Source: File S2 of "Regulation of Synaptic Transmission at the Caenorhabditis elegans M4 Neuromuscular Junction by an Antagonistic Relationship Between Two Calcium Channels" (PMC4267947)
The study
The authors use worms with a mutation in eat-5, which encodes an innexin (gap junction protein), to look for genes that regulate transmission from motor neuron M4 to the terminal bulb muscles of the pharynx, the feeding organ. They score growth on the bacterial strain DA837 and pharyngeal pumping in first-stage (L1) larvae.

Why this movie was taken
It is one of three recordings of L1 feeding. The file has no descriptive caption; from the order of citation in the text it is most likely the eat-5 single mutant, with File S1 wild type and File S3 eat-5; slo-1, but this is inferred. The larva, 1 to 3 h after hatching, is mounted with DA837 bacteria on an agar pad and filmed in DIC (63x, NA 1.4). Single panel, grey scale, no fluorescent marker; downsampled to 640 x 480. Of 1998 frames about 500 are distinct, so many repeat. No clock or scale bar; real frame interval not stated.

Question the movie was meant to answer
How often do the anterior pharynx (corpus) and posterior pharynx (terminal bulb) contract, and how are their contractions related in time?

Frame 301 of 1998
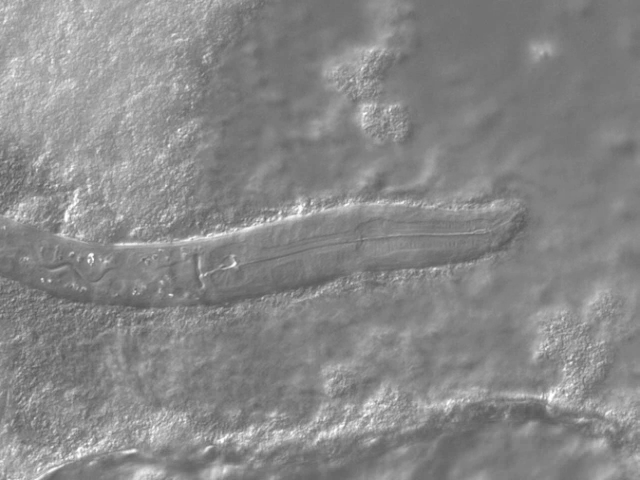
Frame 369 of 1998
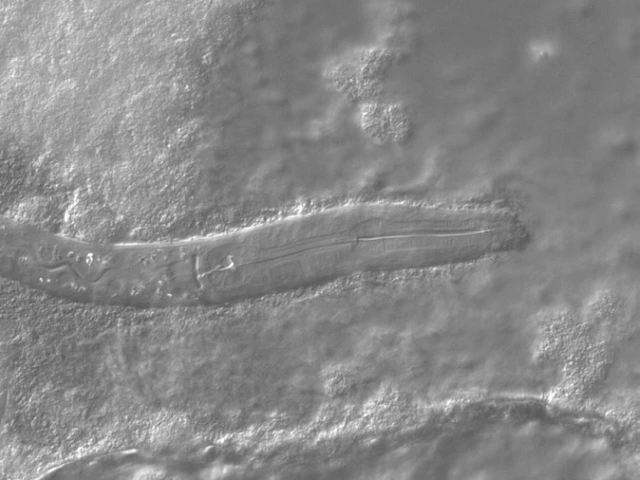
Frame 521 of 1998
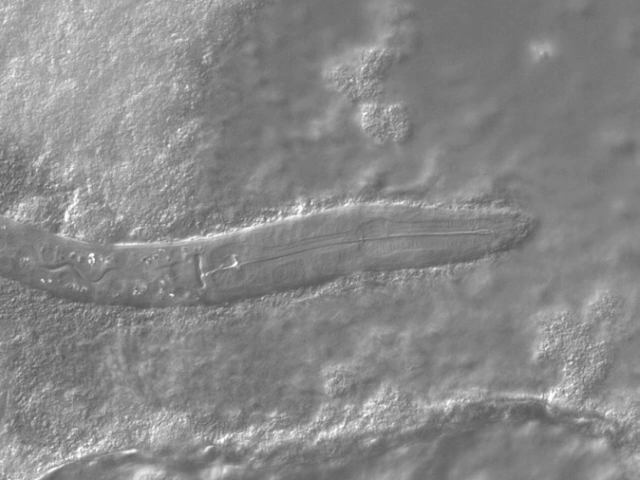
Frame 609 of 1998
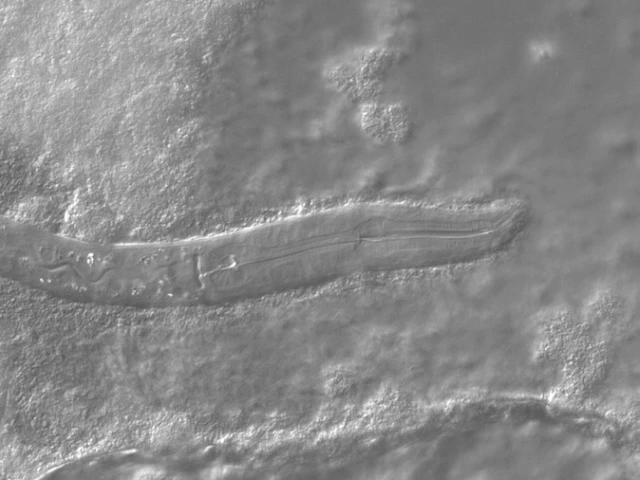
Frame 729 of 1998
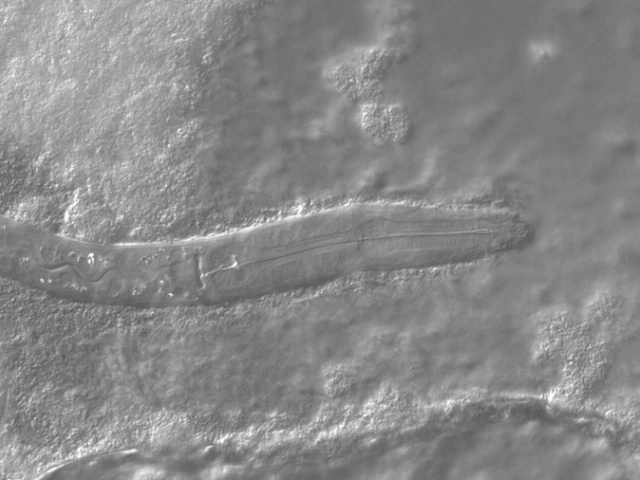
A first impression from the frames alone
Every bulb contraction comes with anterior isthmus opening and then a peristaltic wave, four out of four. Seen: at 81–109, 373–400, 1265–1289 and 1465–1489 the grinder turns, the anterior isthmus opens, and as the bulb relaxes an opening occupies the posterior isthmus, moving backward in the better-resolved events. No such wave is noted after the corpus-only pumps. From other work, the bulb normally contracts with every pump, while peristalsis follows only some pumps and needs M4. Inference: without EAT-5 the isthmus and bulb may fire as one rear compartment mainly when M4 is active. Alternatively, bulb contraction itself, or muscle coupling within the rear, could set off the wave. Four events cannot separate these.

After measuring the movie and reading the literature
Each rear-pharynx squeeze precedes a swallowing wave
In one filmed larva lacking the gap-junction protein EAT-5, all four contractions of the grinding bulb at the back of the feeding organ came with an opening of the tube in front of it and then a swallowing wave, while in the one normal larva filmed only about one bulb contraction in five was followed by such a wave.

The C. elegans pharynx draws food in with its front (corpus) and crushes it in its rear bulb; a swallowing wave in the isthmus carries food between them. The cause of what follows is untested: M4 was neither recorded nor removed, and firing rate was not changed.

In File S2, labelled eat-5, 4 of 4 bulb contractions in one larva come with an anterior isthmus opening and then a posterior opening that moves backward overall, though not smoothly in every frame. Template matching finds these four and no others. Of 54 assessable corpus-only pumps, 52 show no posterior signal; the other two coincide with displacement of the pharynx, one checked in the frames, the other not. Five further pumps overlap or closely follow a wave and cannot be judged. Small anterior blips accompany many corpus-only pumps.

In eat-5; slo-1 (File S3) a posterior opening follows 21 of 21 bulb contractions, one added by eye and one on a blurred frame. Travel was not measured there. Four of 21 have no detected corpus pump; two were inspected and the corpus looks shut, though faint corpus readings remain. Against a clean rule, four S3 corpus pumps without a bulb event have anterior signals as high as bulb events, probably from body motion, and the posterior ranges just touch. In wild type about 20 of 101 bulb contractions are followed by a wave, an approximate count from one moving larva in which short waves may be missed.

I infer that isthmus and bulb act as one rear unit when EAT-5 is missing. Slow firing may explain the full pairing: in PMC6499512, 14% of wild-type pumps, 59-86% of pumps in slow eat-2 mutants and 100% under arecoline are followed by peristalsis. Against this, waves can also occur 8-9 sampled frames apart.

The M4 proposal is not shown. The paper regards M4-to-bulb transmission as silent unless slo-1 is lost, and all four S2 bulb events fall 0-2 sampled frames after a corpus pump (about 2% by chance), which fits leaked corpus excitation or shared input equally well. Corpus-free events were seen only in eat-5; slo-1.

In the source paper, Figures 1, 2 and 5 and the combined supplement show growth, bulb rate and a model; Figures 3 and 4 were not opened. Text searches found nothing on isthmus or peristalsis. Earlier eat-5 papers were not readable, so priority is open. What is left as new is the high pairing when only the rear is slow. A decisive test would pace eat-5 bulbs at wild-type rates, or ablate M4, and count waves per contraction.

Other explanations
(1) M4 activity triggers bulb and wave together. Untested: M4 not recorded. For: in S3, where M4-to-bulb transmission is said to be active, 21 paired events against 4, and 4 of 21 without a detected corpus pump. Against for S2: the paper holds this synapse silent without slo-1 loss, and 4 of 4 bulb events follow a corpus pump within 0-2 sampled frames, as leak of corpus excitation or shared neural input would give. Main driver in S2 about 0.3; more plausible in S3. (2) Bulb contraction itself triggers the wave. Against: about 81 of 101 scored wild-type bulb contractions have none. About 0.1, unless it depends on firing rate. (3) Raised muscarinic (GAR-3) drive, as in eat-2 (PMC6499512). Untested; about 0.2, overlaps with slow firing. (4) Wild-type waves undercounted because they are short (113 ms in PMC6499512) and pumps are only about 4-5 sampled frames apart. Possible, but would need most waves missed; about 0.1. (5) Motion or focus artefact. In S2 below 0.03: the lumen visibly opens and the signal travels, and displacement alone (frame 1893) did not turn the grinder. In S3 motion does raise the signals, so single S3 events are less certain.

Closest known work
Nearest opened: PMC6499512 (passages). Same: worm feeding larvae, peristalsis always following a pump, and a rising share of pumps followed by peristalsis when pumping is slow (14% wild type, 59-86% eat-2, 100% arecoline). Different: a nicotinic receptor mutant, whole pumps slow, corpus not uncoupled. Left as new: the same high share, 4 of 4 and 21 of 21, when only the rear fires slowly while the corpus keeps pumping. PMC4267947 (source, opened): same movies and the known asynchrony, no peristalsis. Starich 1996 (PMC2120886): tried, not in the open collection. Chiang 2006 and Avery 1993: not found or read; they may already hold this, so priority is open.

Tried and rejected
First registration attempt failed on an unsupported argument. Grinder difference signal gave a false fifth S2 event (frame 1893), rejected by eye and template matching. Template matching undercounted wild type (44; head motion), so the difference signal was used (102 peaks, 101 scored). Wild-type wave count depends on threshold: 20 above 2, 18 above 3; eight candidates were viewed and some are weak (sampled frames 23 and 138). S3 template matching found 20; sampled frame 123 was added from the contact sheet, and frame 402 is blurred. S3 detector lists 31 corpus pumps away from a bulb peak; only 15 remain after excluding those near a bulb event, and several of the 15 are affected by motion. The rate of S3 bulb events is about five times S2's, more than the doubling the paper averages, so these single larvae may not be typical. Real frame interval unknown; no rates per minute claimed.

